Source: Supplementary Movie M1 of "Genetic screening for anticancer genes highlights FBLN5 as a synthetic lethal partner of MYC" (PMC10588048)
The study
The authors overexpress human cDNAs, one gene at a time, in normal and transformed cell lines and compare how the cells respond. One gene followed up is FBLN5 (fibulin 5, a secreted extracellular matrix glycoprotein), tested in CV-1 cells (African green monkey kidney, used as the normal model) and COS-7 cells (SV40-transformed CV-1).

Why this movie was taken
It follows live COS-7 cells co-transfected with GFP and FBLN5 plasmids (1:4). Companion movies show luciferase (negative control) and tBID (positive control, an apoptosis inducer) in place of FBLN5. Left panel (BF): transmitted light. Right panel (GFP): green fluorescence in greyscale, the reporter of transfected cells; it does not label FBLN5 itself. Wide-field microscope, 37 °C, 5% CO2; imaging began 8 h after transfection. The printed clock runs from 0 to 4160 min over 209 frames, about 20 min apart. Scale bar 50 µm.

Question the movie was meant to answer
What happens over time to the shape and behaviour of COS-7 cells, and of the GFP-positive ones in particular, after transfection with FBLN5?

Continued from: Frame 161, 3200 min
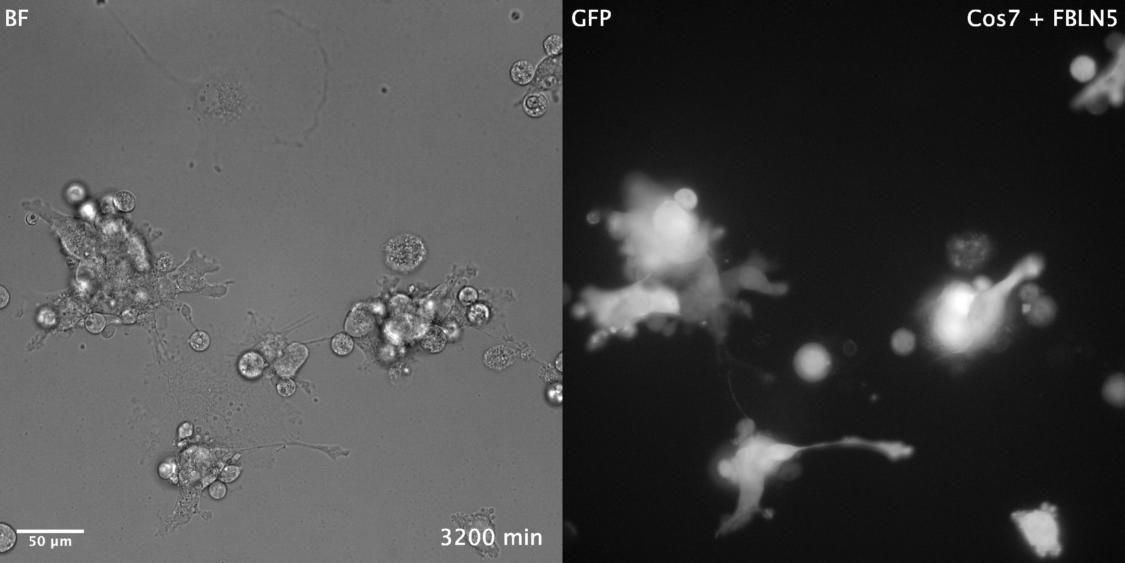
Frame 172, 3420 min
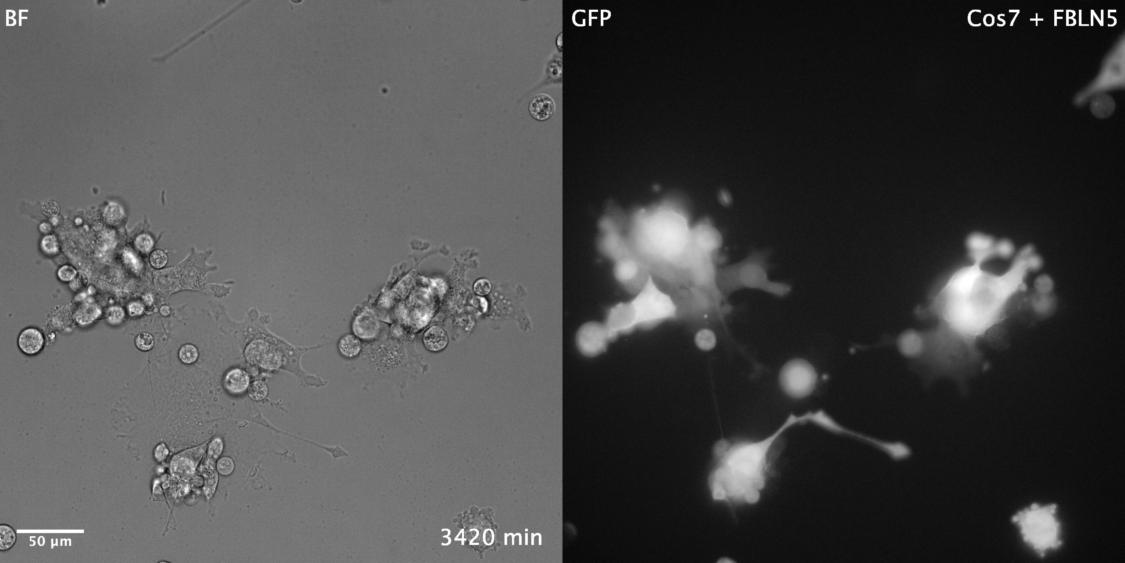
Contraction now dominates the lower cluster, while other cells, with and without GFP, renew their spreading. The cluster's flattened foot narrows and is gone by 3380 min, leaving a lobed, compact mass. The spindle cell's tail bends upward over the same period with its far foot still anchored, perhaps because a mid-tail adhesion takes the pull. The GFP-filled bridge to the upper cluster's process loses its kink and straightens, which fits tension along it.

The large cluster instead pushes out round-ended GFP-positive knobs from about 3320 min, and a dimmer positive skirt spreads beneath it. Under the upper cluster, a bright cell shortens and a drifting sphere docks at its end. The lower-edge cell turns knobbly again.

The GFP-negative crawler withdraws its broad front and leaves the field by 3340 min, trailing its tail. Beside the positive sphere between the clusters, GFP-negative material spreads into a star and keeps that sphere attached. It is either the thin cell already spread there or the rounded cell that settled on it by 3160 min, so a detached cell may have regained its grip.

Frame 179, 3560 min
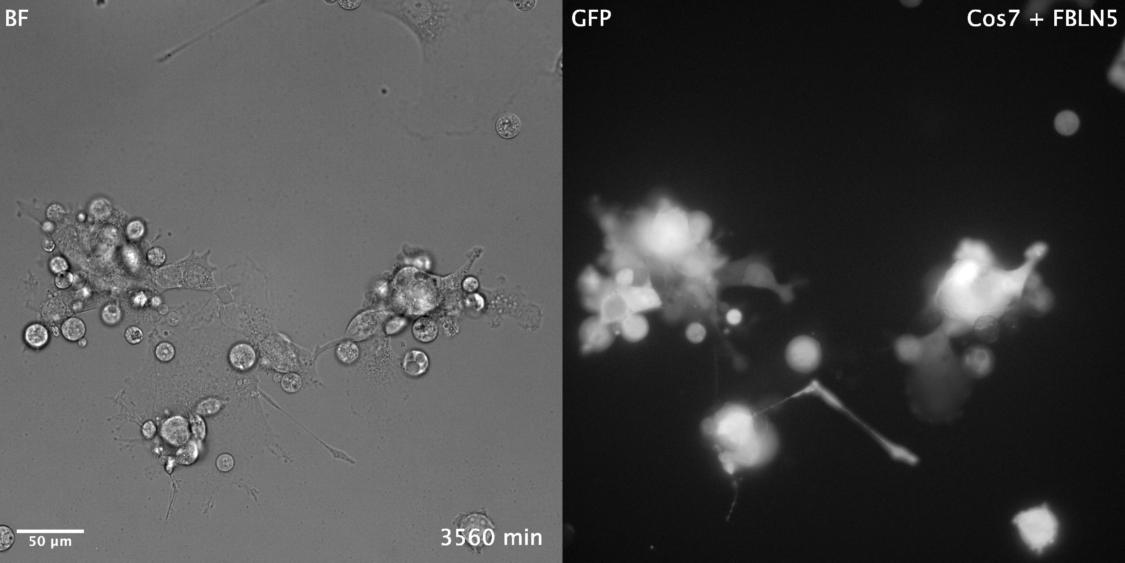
The lower cluster is gathering cytoplasm toward its centre faster than its adhesions let go. Between 3440 and 3520 min the spindle cell's link to it thins from a broad arm to a beaded thread, while the outer segment holds its bend and far foot, so a mid-tail adhesion probably carries the pull. The cluster heaps into a rounded mass, leaving a second beaded thread below, probably a retraction fibre.

The large cluster shows both responses: one knob rises on a thin stalk by 3460–3480 min and is withdrawn by 3560 min, while a thicker arm persists. Its dim GFP-positive skirt spreads into a broad, smooth-edged lobe, so attachment still works there.

Rounded positive cells collect around the bright cell under the upper cluster, one arriving by 3480 min, consistent with recapture. The lower-edge cell becomes less lobed again. From above, a large GFP-negative cell advances with a thin, curved front, possibly the earlier crawler returning; poor spreading is still not universal.

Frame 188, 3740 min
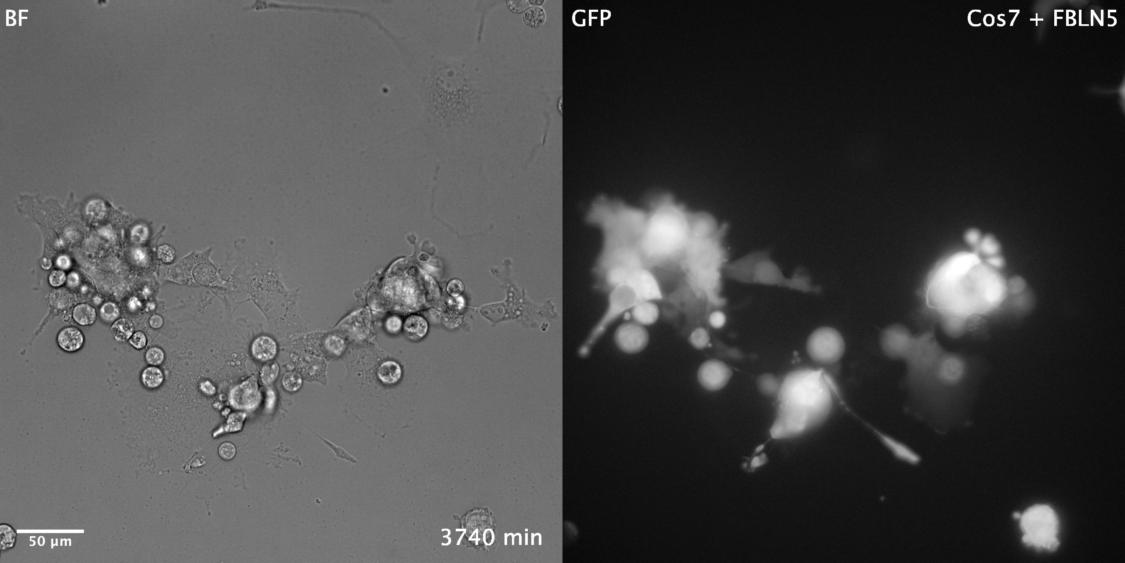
The lower cluster releases its rear and is hauled to the spindle cell's mid-tail bend, so that adhesion now looks like a working anchor. The link shortens and thickens from about 3640 min, and the bridge to the upper cluster's process fades. Between 3720 and 3740 min the mass jumps roughly 40 µm, leaving GFP-filled fragments behind. This suggests actomyosin tension released suddenly when rear adhesions failed, and the earlier thinning of the link was not a separation.

The upper cluster flattens into sharp corners, and the bright cell beneath it extends a long, knob-ended arm from about 3680 min. The large cluster instead withdraws its thick arm by 3720 min and rounds up, with small GFP-positive bodies on top, either blebs or captured fragments; its dim skirt stays spread.

Near the large cluster, a cell without distinct GFP becomes star-shaped and pulls away. The broad GFP-negative cell crawls about 50 µm farther in, so motility persists about 70 h after transfection.

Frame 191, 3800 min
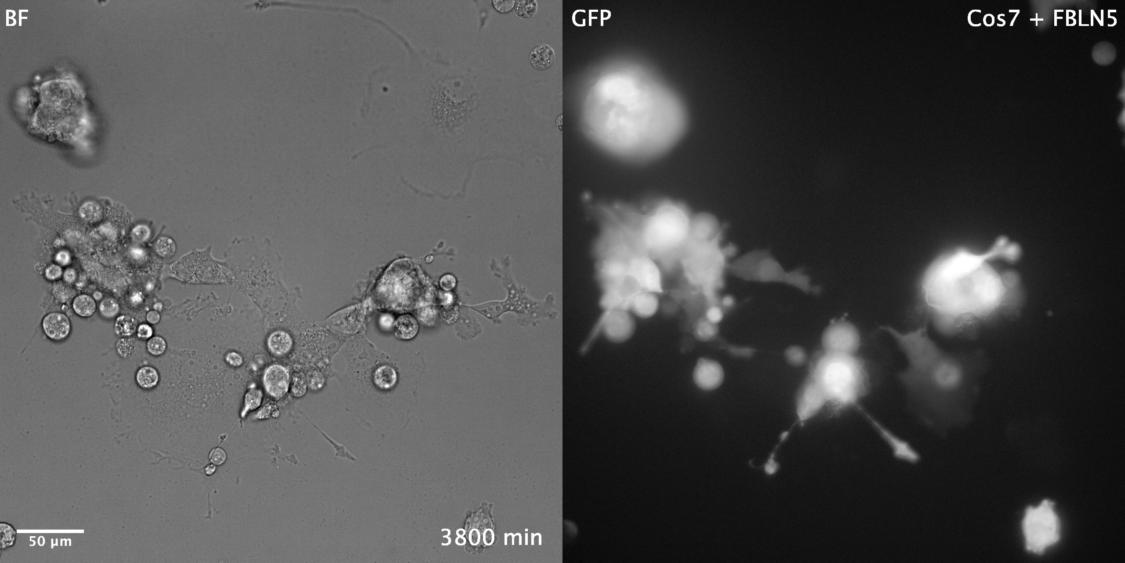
A whole clump of GFP-positive cells has now lost its grip, so detachment is not limited to single spheres. Roughly 65 µm across and out of focus, it appears above the upper cluster at 3800 min but was absent 20 min earlier, so it probably floated in from outside the field. Its cells still cohere and hold GFP, which fits cell–cell adhesion outlasting substrate adhesion.

The lower cluster moves another 25–30 µm until it touches a positive sphere. Its link to the spindle cell's anchored foot shortens and straightens, while a beaded rear thread lengthens, so the mass is now stretched between two anchors and the mid-tail bend has released.

The small bodies on the large cluster join a stalked arm by 3800 min, so they were probably protrusion tips rather than captured fragments. Its dim skirt forms a pointed, concave corner, probably under tension. The upper cluster withdraws cytoplasm from its upper corner, leaving a beaded thread, and its knob-ended arm thins.

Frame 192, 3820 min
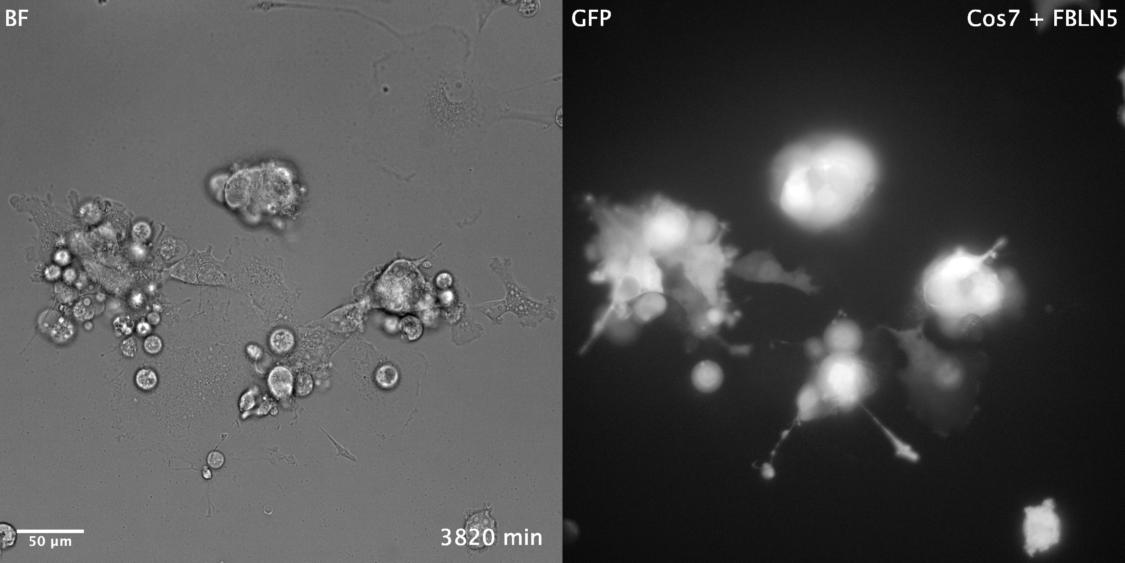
The detached GFP-positive clump is still adrift, while a rounded cell at the upper cluster probably loses membrane integrity. The clump travels about 155 µm in 20 min, far too fast for crawling, which strengthens the view that it floated in; its cells hold together and keep their GFP.

At the base of the upper cluster, a positive sphere fades to a faint blur as its body becomes larger and speckled in transmitted light. Swelling plus loss of a soluble reporter suggests membrane rupture, perhaps secondary necrosis, although defocus may add to the dimming. Small lobed bodies crowd beside it where smoother spheres sat, which could be apoptotic fragmentation. The same cluster's sharp corners remain attached.

The large cluster withdraws its stalked arm to a thin thread, so its contraction machinery still works, while its dim skirt stays spread. The lower cluster barely changes. The broad GFP-negative cell extends thin processes, so visible spreading continues outside the expressers.

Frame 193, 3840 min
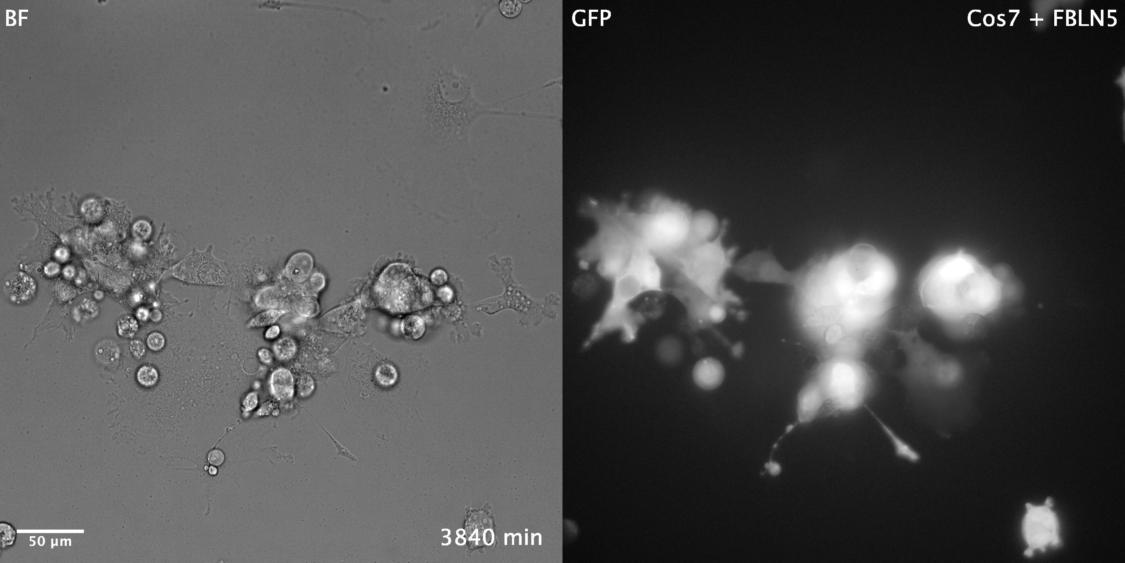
The detached GFP-positive clump comes to rest among the three attached clusters, where cell–cell contact can probably recapture it. It moves about 80 µm in 20 min, again far faster than crawling, and now overlaps the lower cluster's top and meets the dim positive cell beside the upper cluster. Whether these contacts are adhesive is still unclear, but the clump's cells remain together and keep their GFP. A rounded lobe at its top is darker than its neighbours, so it may be a bleb or a weakly expressing cell.

At the upper cluster's base, a bright positive body is replaced by a dark, speckled one, while a faint sphere appears nearby. This could be another membrane rupture with GFP leakage, or the body may have come loose. The earlier swollen, granular body appears to have drifted to the cluster's outer side.

The large cluster's remaining thread is gone, completing that withdrawal. The lower cluster still holds both its beaded thread and straight anchored foot.

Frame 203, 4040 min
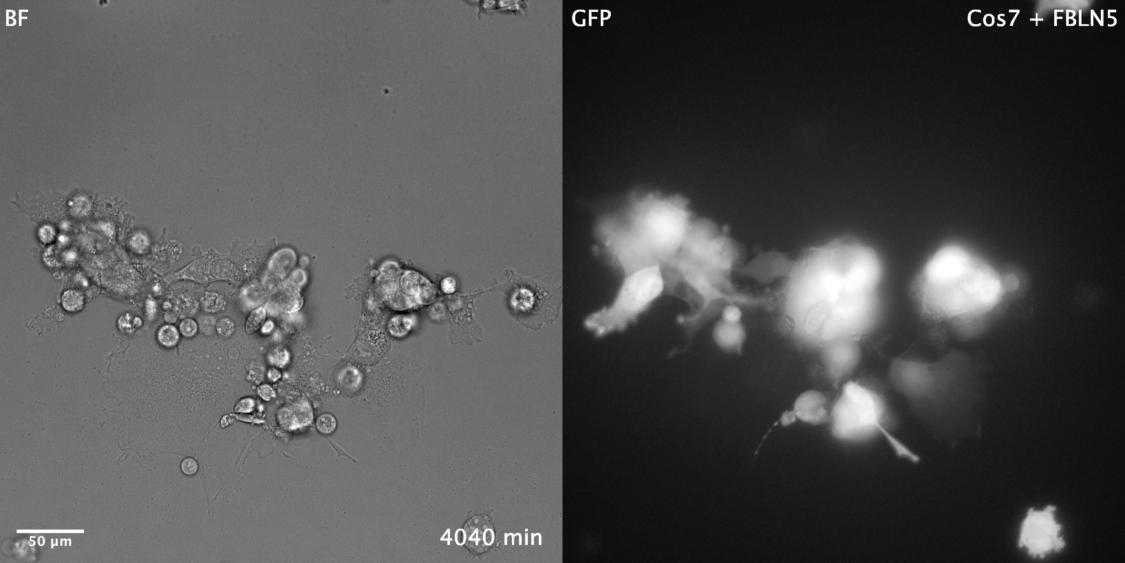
The floated-in GFP-positive clump is now probably held by cell–cell adhesion: it stays against the lower cluster and the dim positive cell for 200 min, and by 4040 min a process from the upper cluster's base reaches toward it. Capture does not require visible expression: a drifting sphere without distinct GFP lands on the GFP-negative star-shaped cell by 3900 min and stays.

The lower cluster slides about 20 µm toward its anchored foot, shortening that link. On its beaded thread, the terminal knob travels inward between about 3900 and 4000 min, leaving a fine distal strand, probably cytoplasm being withdrawn along a retraction fibre.

The upper cluster's lower cell retracts its long pointed arm by 3980 min, then regains a blunt, knobby foot. A positive sphere is drawn to that cluster's base, perhaps by a tether, while the large cluster's skirt spreads further. The broad GFP-negative crawler leaves the field after 4000 min, still motile.

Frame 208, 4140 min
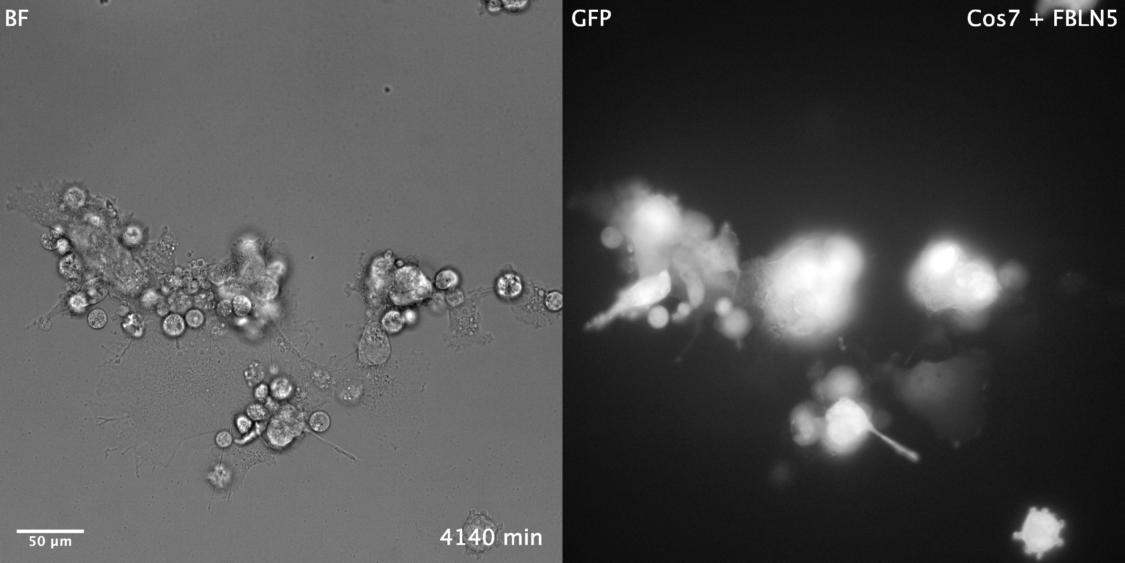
The lower cluster comes away from the captured GFP-positive clump, so that capture was only partial or temporary. Between 4080 and 4100 min the positive body bridging them moves down with the lower cluster, leaving a gap with small GFP-filled remnants, probably broken contacts or retraction fibres. The cluster also finishes withdrawing its beaded rear thread, which curls at 4100 min and is gone by 4120 min, while its anchored foot still holds.

The upper cluster's process toward the clump retracts by 4100 min. The dim positive cell between them loses its spread outline by 4140 min, and small rounded bodies crowd that place. It may have rounded and fragmented, probably by apoptosis, but arriving spheres and glare from the clump could hide it.

Loose cells keep redistributing: positive spheres lodge around the upper cluster by 4100 min, and another sphere without distinct GFP arrives near the star-shaped cell. The lower cell of the upper cluster re-extends a narrow foot, so some expressers still protrude at about 77 h after transfection.

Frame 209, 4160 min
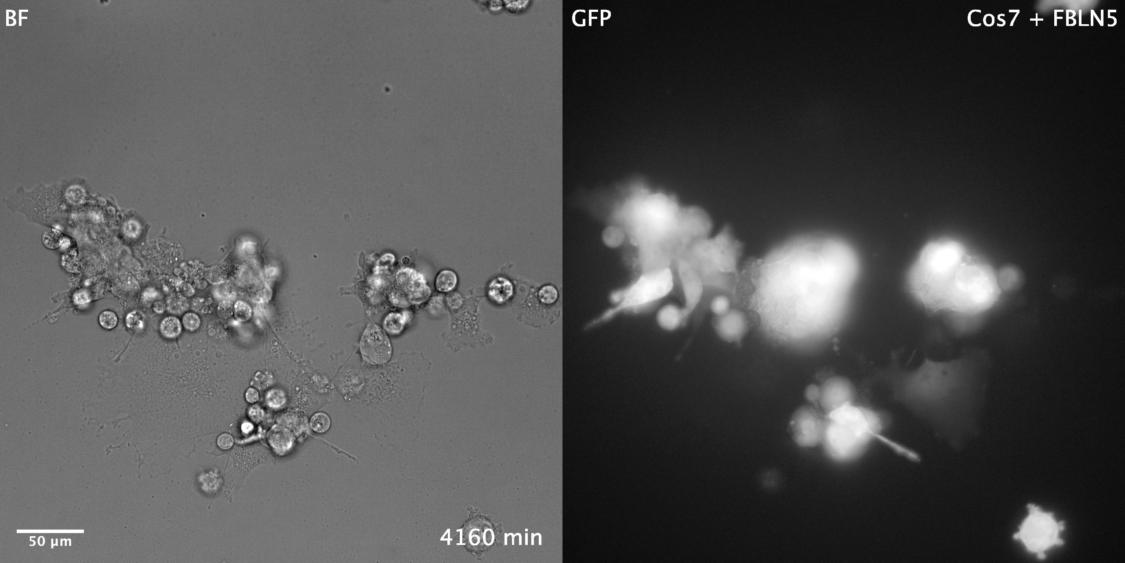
The transfected cells end the movie still divided between attachment and rounding, with only local remodelling in this last interval. The lower cell of the upper cluster narrows its foot and bears a small side knob, either a bleb or a lodged body, while the neighbouring spread cell pulls in its edge, suggesting contraction. The lower cluster rearranges into two lobes and gains a small positive sphere, yet its anchored foot holds.

Where the dim positive cell lay, small GFP-poor bodies outline the clump's edge and its spread shape has not returned, which strengthens but does not prove fragmentation.

By about 77 h after transfection, many GFP-positive cells have lost substrate grip, rounded or clumped, and some have probably died, yet the large cluster's skirt remains spread. Rounded cells without distinct GFP are also common. The movie therefore fits weakened adhesion and survival with FBLN5, but attributing this to fibulin-5 needs the luciferase control.

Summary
COS-7 cells hold the substrate through adhesions, crawl by actin protrusion and actomyosin contraction, and stick to one another. Transfected cells began showing GFP at about 160 min (nearly 11 h after transfection). GFP-negative neighbours entered mitosis, but two pairs merged again by about 700 min and a third cell collapsed, so divisions often failed. Until about 1040 min, the positive cells showed no common shape change. From about 1240–1420 min their fates diverged: some rounded or blebbed while others crawled and respread. By 2300 min rounded cells, with and without distinct GFP, ringed compact, piled-up clusters. Attached positive cells kept alternating protrusion and contraction; tension probably hauled the lower cluster about 40 µm between 3720 and 3740 min. Loose spheres drifted, docked and sometimes left again, and a positive clump probably floated in at 3800 min and lodged among the clusters. A few cells fragmented or lost GFP, probably by apoptosis or membrane rupture. At 4160 min (about 77 h) rounded and clumped cells predominated, though a dim positive skirt stayed spread.

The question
The movie answers this partly. Over time, many GFP-positive cells rounded, blebbed, clumped or lost substrate grip, and some probably died, while others kept moving and respreading to the end. The 0, 2300, 3200 and 4160 min frames show the progression; fragmentation is best seen near 1780 and 3120 min. Rounding was not confined to positive cells: secreted fibulin-5 could act on neighbours, but cells with undetectable GFP may also express it, and spheres drift in.

In the luciferase control, cells also pile up early (640–900 min) and some bright clumps persist, so piling alone is not specific. But its cells then spread, covering about half the field at 0 min and three quarters at 4160 min, with few loose spheres. The FBLN5 field does not fill in and ends with many. The tBID field also has clumps ringed by spheres, though with spread cells between them. The comparison supports weakened adhesion and survival with FBLN5, but it is one field each, the FBLN5 field starts sparser and more poorly spread, GFP does not measure fibulin-5, and no death marker was used. In other work, added fibulin-5 reduced ovarian cancer cell adhesion to laminin and collagen I (PMC5865667), so an anti-adhesive action is plausible.

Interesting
1. Cell–cell cohesion seems to outlast substrate adhesion: the clump stays together and bright from 3800 to 4160 min, and spheres are recaptured. Detached cells have mixed fates. One sphere round for about a day probably drifted 130 µm by 2820 min with its GFP intact, while another, captured at 2440 min, swelled and lost most of its GFP by 3000 min. Confidence is moderate. Add annexin V and a dead-cell dye, replate the floaters, and compare wild-type with RGD-mutant FBLN5.

2. The lower-edge positive cell becomes knobbly from about 1240 min, repeatedly loses and regains its lobes, and remains bright in place at 4160 min. This could be sustained non-lethal blebbing or repeated protrusion rather than committed apoptosis. Confidence is moderate. A caspase-3/7 reporter, an actin marker and myosin inhibition would separate these.

3. A very thin cell without distinct GFP spreads to roughly 95 by 125 µm beside the lower cluster by 1780 min and pushes its front until about 2060 min, so medium shared with expressers does not block spreading. Its margin then breaks into radial strands; the faint trails at 2300 min are therefore probably its retraction fibres, at least in part. The fan of lines at 4160 min could be similar residue or deposited matrix. Confidence is good for the cell, low for the later lines. Stain for membrane, integrins and fibulin-5, with luciferase-transfected cells as control.

